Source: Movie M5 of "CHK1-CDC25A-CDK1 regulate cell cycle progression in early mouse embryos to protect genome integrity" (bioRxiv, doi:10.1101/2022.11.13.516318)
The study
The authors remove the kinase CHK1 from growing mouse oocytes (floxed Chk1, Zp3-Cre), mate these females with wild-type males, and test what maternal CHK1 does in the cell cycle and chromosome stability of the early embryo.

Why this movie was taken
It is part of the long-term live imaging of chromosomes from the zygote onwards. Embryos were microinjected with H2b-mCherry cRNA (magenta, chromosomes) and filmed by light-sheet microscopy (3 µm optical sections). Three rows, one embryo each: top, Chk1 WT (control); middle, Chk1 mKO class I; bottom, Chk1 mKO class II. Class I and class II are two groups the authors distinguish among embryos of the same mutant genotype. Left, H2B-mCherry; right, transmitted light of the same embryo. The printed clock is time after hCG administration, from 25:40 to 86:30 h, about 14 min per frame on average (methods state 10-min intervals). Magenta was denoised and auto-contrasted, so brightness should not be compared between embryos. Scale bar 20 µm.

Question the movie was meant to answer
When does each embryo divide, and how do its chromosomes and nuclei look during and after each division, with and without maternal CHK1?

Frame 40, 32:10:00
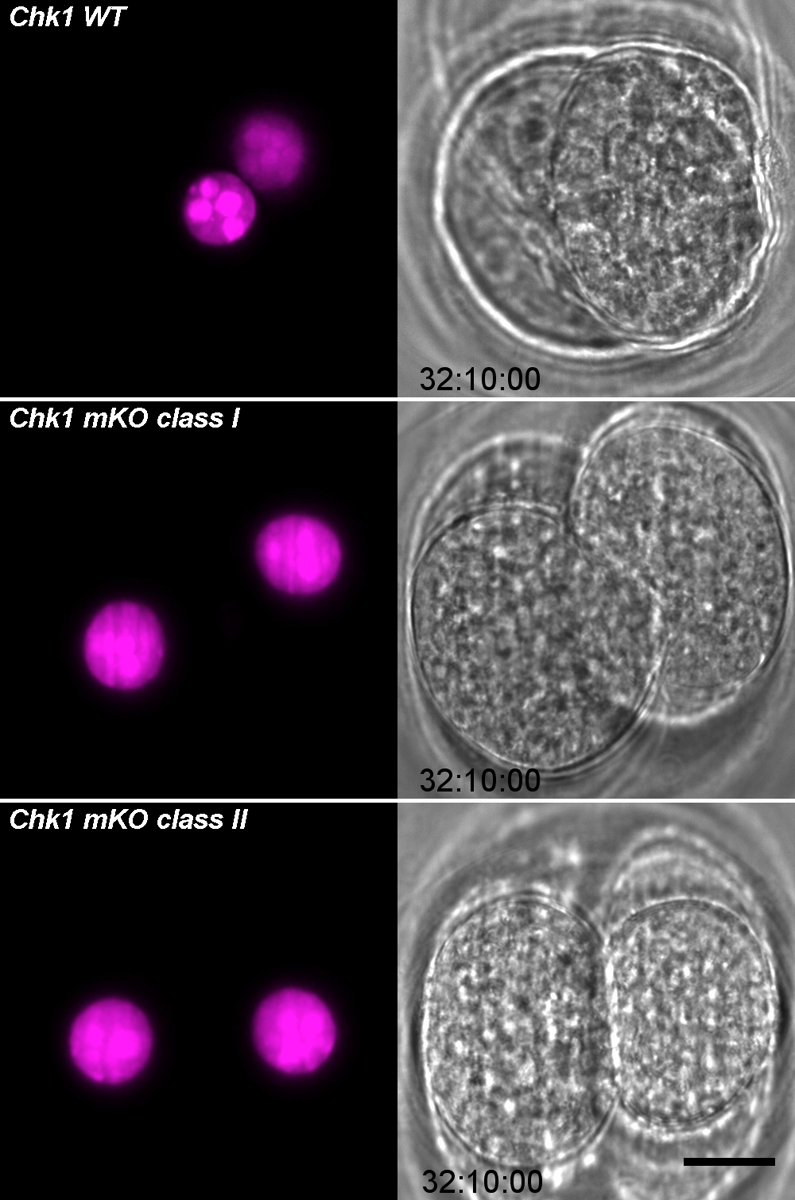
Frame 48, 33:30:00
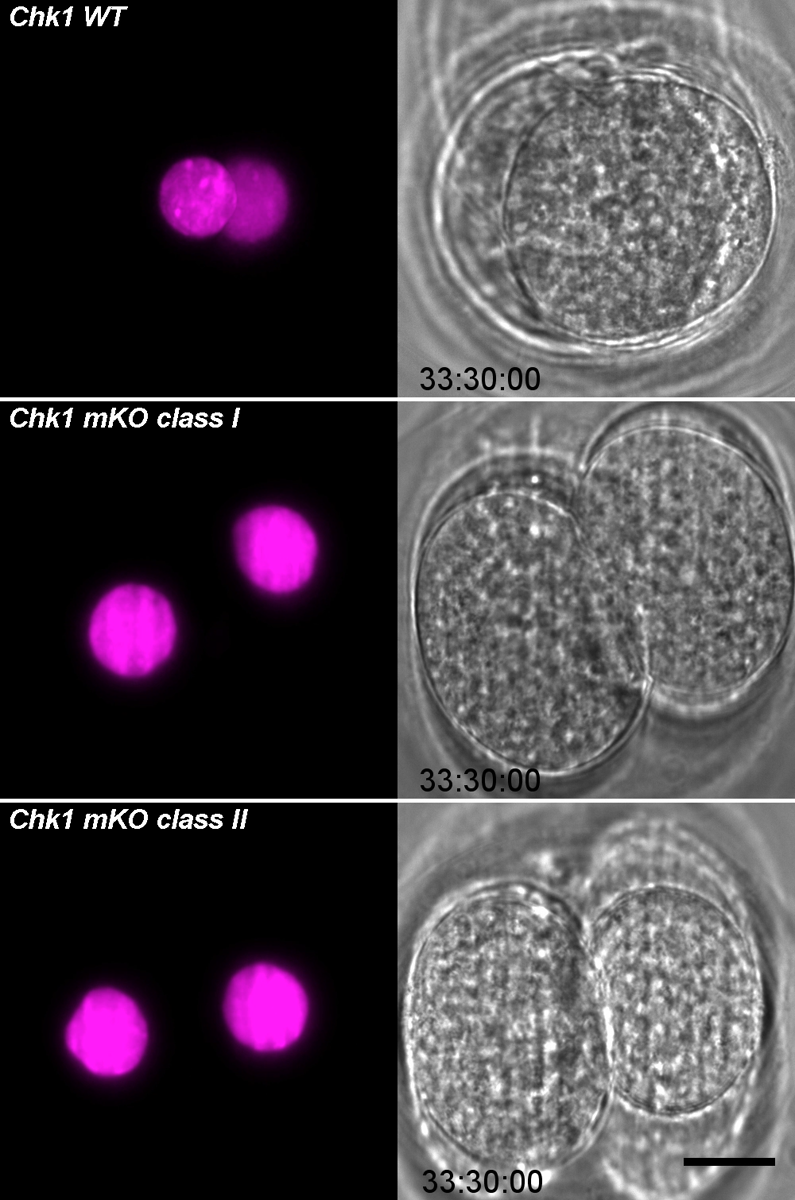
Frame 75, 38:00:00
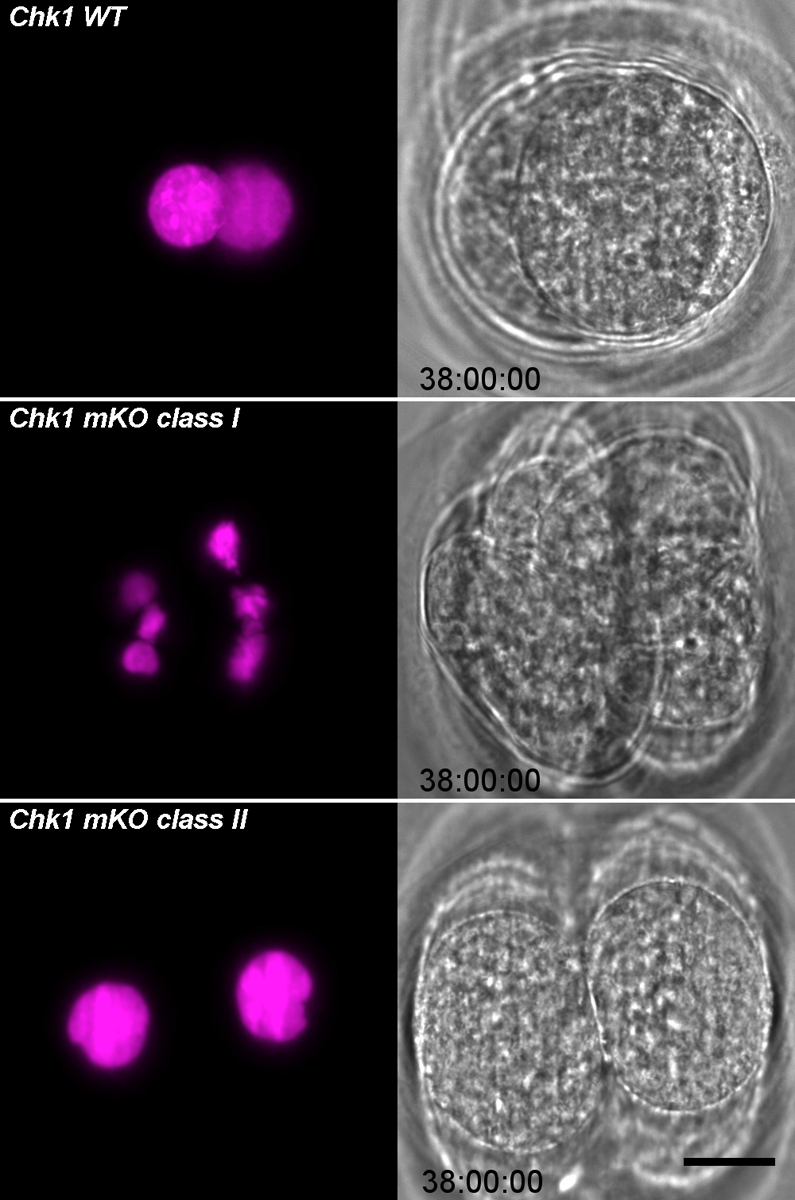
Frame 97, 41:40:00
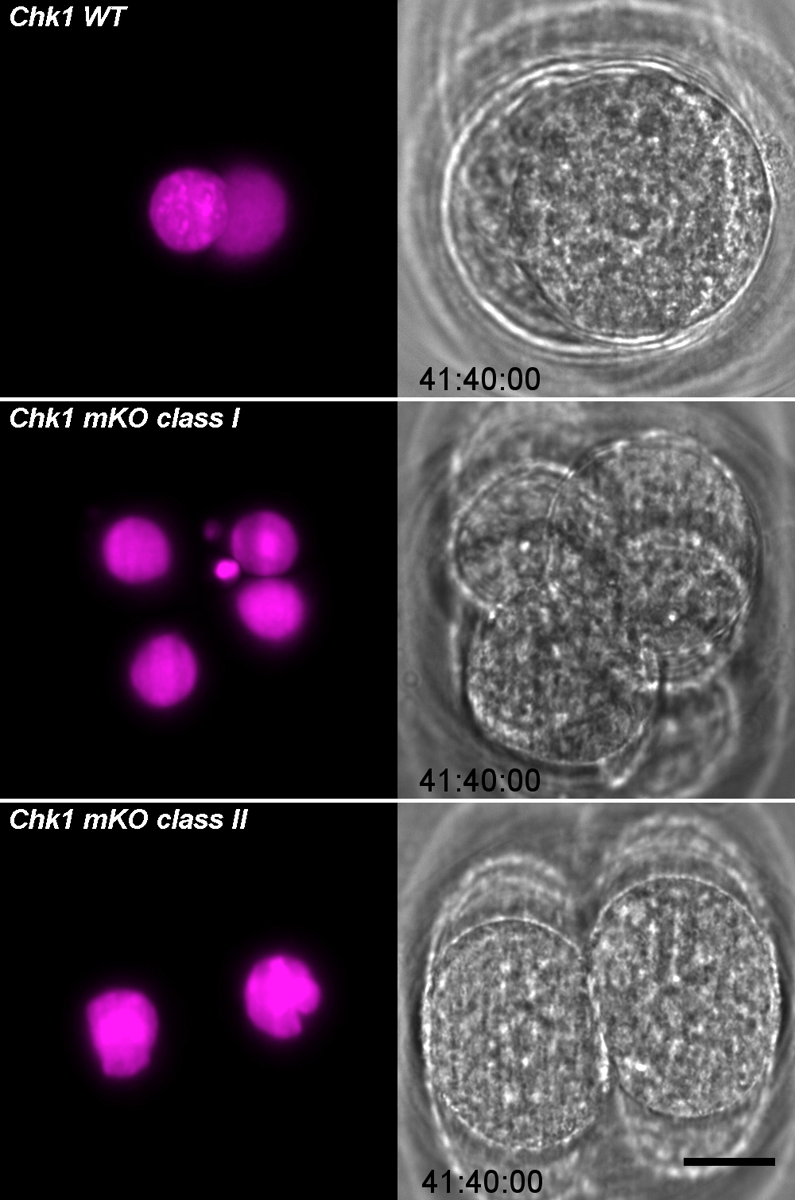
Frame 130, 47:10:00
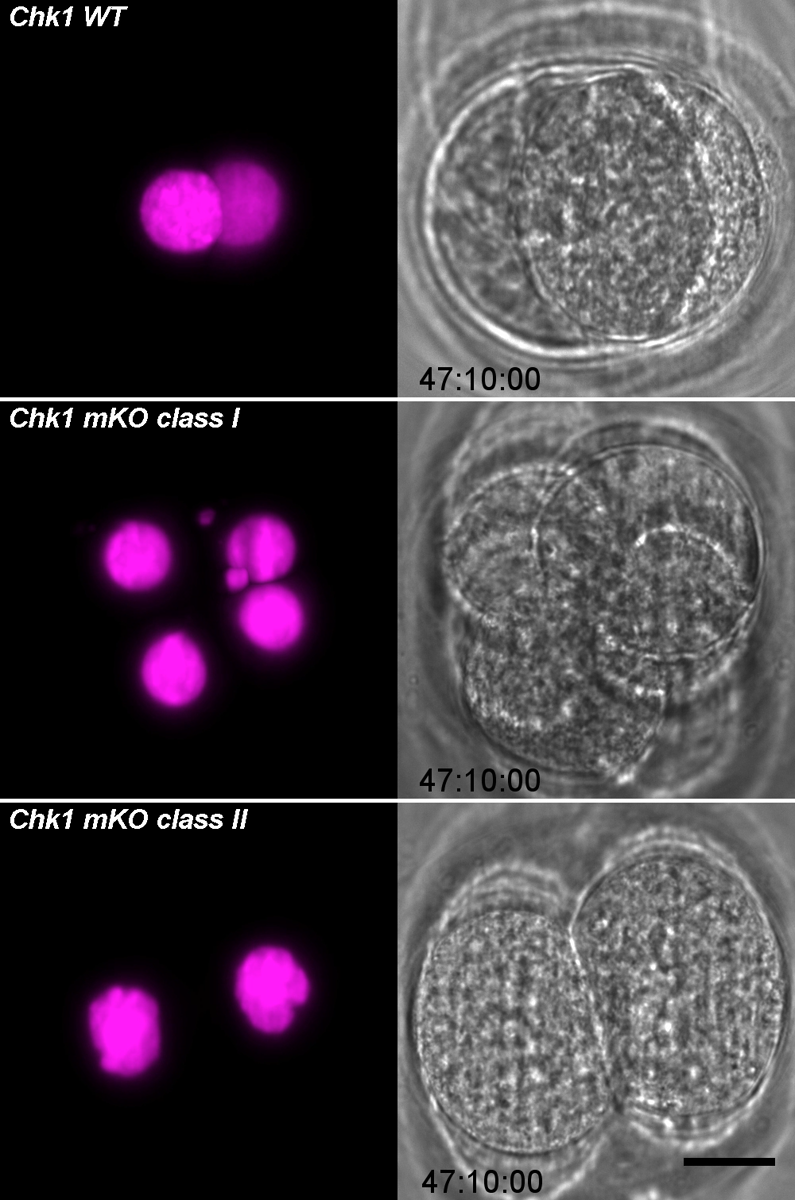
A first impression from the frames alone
Class II nuclei start to deform when class I enters premature mitosis, possibly an attempted mitotic entry that was aborted. Seen: at 34:20, less than an hour before class I condenses its chromatin (35:10-35:20), one class I nucleus is no longer round but indented. Class II nuclei show a bump at 34:20-35:30 and a clear notch by 36:40. They then stay notched or lobed for about 12 h without condensing. The control's nearer nucleus stays round. Inference: both mutant embryos may reach a CDK1 threshold at about 34-36 h. Class I would pass it, while class II would activate CDK1 only partly, enough to soften the lamina or change cytoskeletal pull, and then be restrained, perhaps by embryonic CHK1 or WEE1. The two classes would then be two outcomes of one near-threshold event rather than separate defects. Damage or abnormal chromatin could also deform the nuclei.

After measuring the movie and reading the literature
Some paused mutant two-cell nuclei become dented
In both filmed class II mouse embryos lacking maternal CHK1, two-cell nuclei became misshapen during the long pause before division, but a similar dent in one embryo lacking maternal CDC25A argues against an aborted early division, which was not tested directly.

After copying its DNA, the two-cell mouse embryo waits many hours in G2. Without maternal CHK1, class I embryos skip the wait and class II embryos keep it. The first reader saw class II nuclei deform about when class I divides and suggested an aborted entry into mitosis. That needs a CDK1 measurement, which no movie contains.

The deformation is real in 2 of 2 class II embryos. In M5 one of two nuclei gains a notch at about 36:30, keeps it on the same side for about 12 h, and is round before condensing. Its sister becomes bumpy and angular. In M2 both nuclei deform, and the nuclear mCDT1 reporter shows a similar outline by eye. The class I indentation is slight, in one of two nuclei, and absent in M2.

The timing link is loose. M5 onsets lie on either side of class I condensation; in M2 the sustained concavity begins over five hours after class I breaks down its envelope, at the strict threshold. Onset estimates change with threshold.

The most useful comparison is M4. In the one embryo lacking maternal CDC25A, with maternal CHK1 intact, one of two nuclei forms a similar notch that relaxes before mitosis; the CDC25A-rescued embryo stays nearly round. CDC25A is the CDK1 activator the paper blames for premature mitosis, so this argues against CDK1 over-activation, but it is one nucleus. Pointing the other way, the CDK1-inhibited mutant in M3 stayed round. Class II shows neither condensation nor mCDT1 dispersal during the dent.

I favour slow infolding of the nuclear outline in long G2, cause unknown. Shrinkage accompanies it in class II (12-24%, four nuclei), but wild-type nuclei shrink up to 13-14% without a sustained notch, the M4 notched nucleus shrinks only 4-6%, and one M5 nucleus shrinks without notching. Relaxation is incomplete in some: one M2 nucleus still looks lobed at f190. Damage may contribute: class II G2 nuclei have more gammaH2AX foci (Fig. S2I). With so few embryos, and wild-type depths of 0.11-0.14 at the loosest mask, embryo variation remains a serious rival.

Fig. 5B shows the shape at 48 h without comment; text searches found no mention but were imperfect, and file S5a was not opened. The paper explains the classes by residual CHK1. The nearest paper opened, PMC10338514, describes inward G2 deformation in HeLa cells, including under CDK1 inhibition. What is left is a modest shape observation; the aborted-mitosis reading is not supported.

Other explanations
1) Aborted CDK1-driven mitotic entry (first reader), about 12%. For: hours roughly overlap in M5; one class I nucleus dents faintly; CDK1-inhibited mKO2 in M3 stays round until breakdown, as it would if dents needed CDK1. Against: loose timing; no condensation or mCDT1 dispersal in class II; dent lasts about 12 h; M2 class I stays round until breakdown; the M4 nucleus notches without maternal CDC25A, while the rescued embryo given extra CDC25A does not. The M4 argument is one nucleus, and its dent may have another cause. CDK1-inhibited mKO1 cannot decide: its nuclei carry tails from a disturbed first division.
2) DNA damage altering nuclear mechanics, about 15%. For: class II G2 nuclei have more gammaH2AX foci at 50 h (Fig. S2I). Against: median only about 3; the one DAPI example is not clearly notched; the Cdc25a mKO also notches (its damage was not examined).
3) Embryo variation, light or injection stress, about 20%. For: one or two embryos per group; wild-type outlines are mildly irregular, and at the 70% threshold depths in M2 and M3 WT reach 0.11-0.14. Against: at 35% only class II and Cdc25a mKO have sustained concavity.
4) Imaging artefact, about 3%: stable position for hours, two channels in M2.

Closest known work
PMC10338514 (opened, passages): HeLa nuclei show inward shape fluctuations in late G2 and early prophase, already in CDK1-inhibited G2 cells, growing into instabilities before envelope breakdown. Same: inward deformation in G2. Different: recordings of about two minutes and growth towards mitosis; here a dent lasting hours in mouse two-cell nuclei that can relax before mitosis. What remains new is only the setting and duration. Not opened, abstracts only: PMC12174318 (envelope invaginations and break mobility), PMC5371643 (review of nuclear morphologies). Title only: PMC8783945 (maternal CHEK1 mutation). Six searches returned no report of notched G2 nuclei in two-cell mouse embryos; this is a limited search.

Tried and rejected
Half-maximum masks on the M5 control (fused overlapping nuclei; depth 0.15-0.25 is not a notch). 55-70% masks for M2 class II and M4 Cdc25a mKO onset (textured dim H2B gives false concavity from the first frames). Area-depth rho near -1 in round nuclei is a one-pixel floor divided by radius; the M5 rho of -0.84 is one autocorrelated nucleus, and M2 gives -0.49 and -0.58, M4 -0.14, so it is not used as evidence. Transmitted light did not show the M5 nuclear outline. M3 mKO1 tails not counted. An earlier statement that the M4 comparison is decisive is withdrawn: it rests on one nucleus.

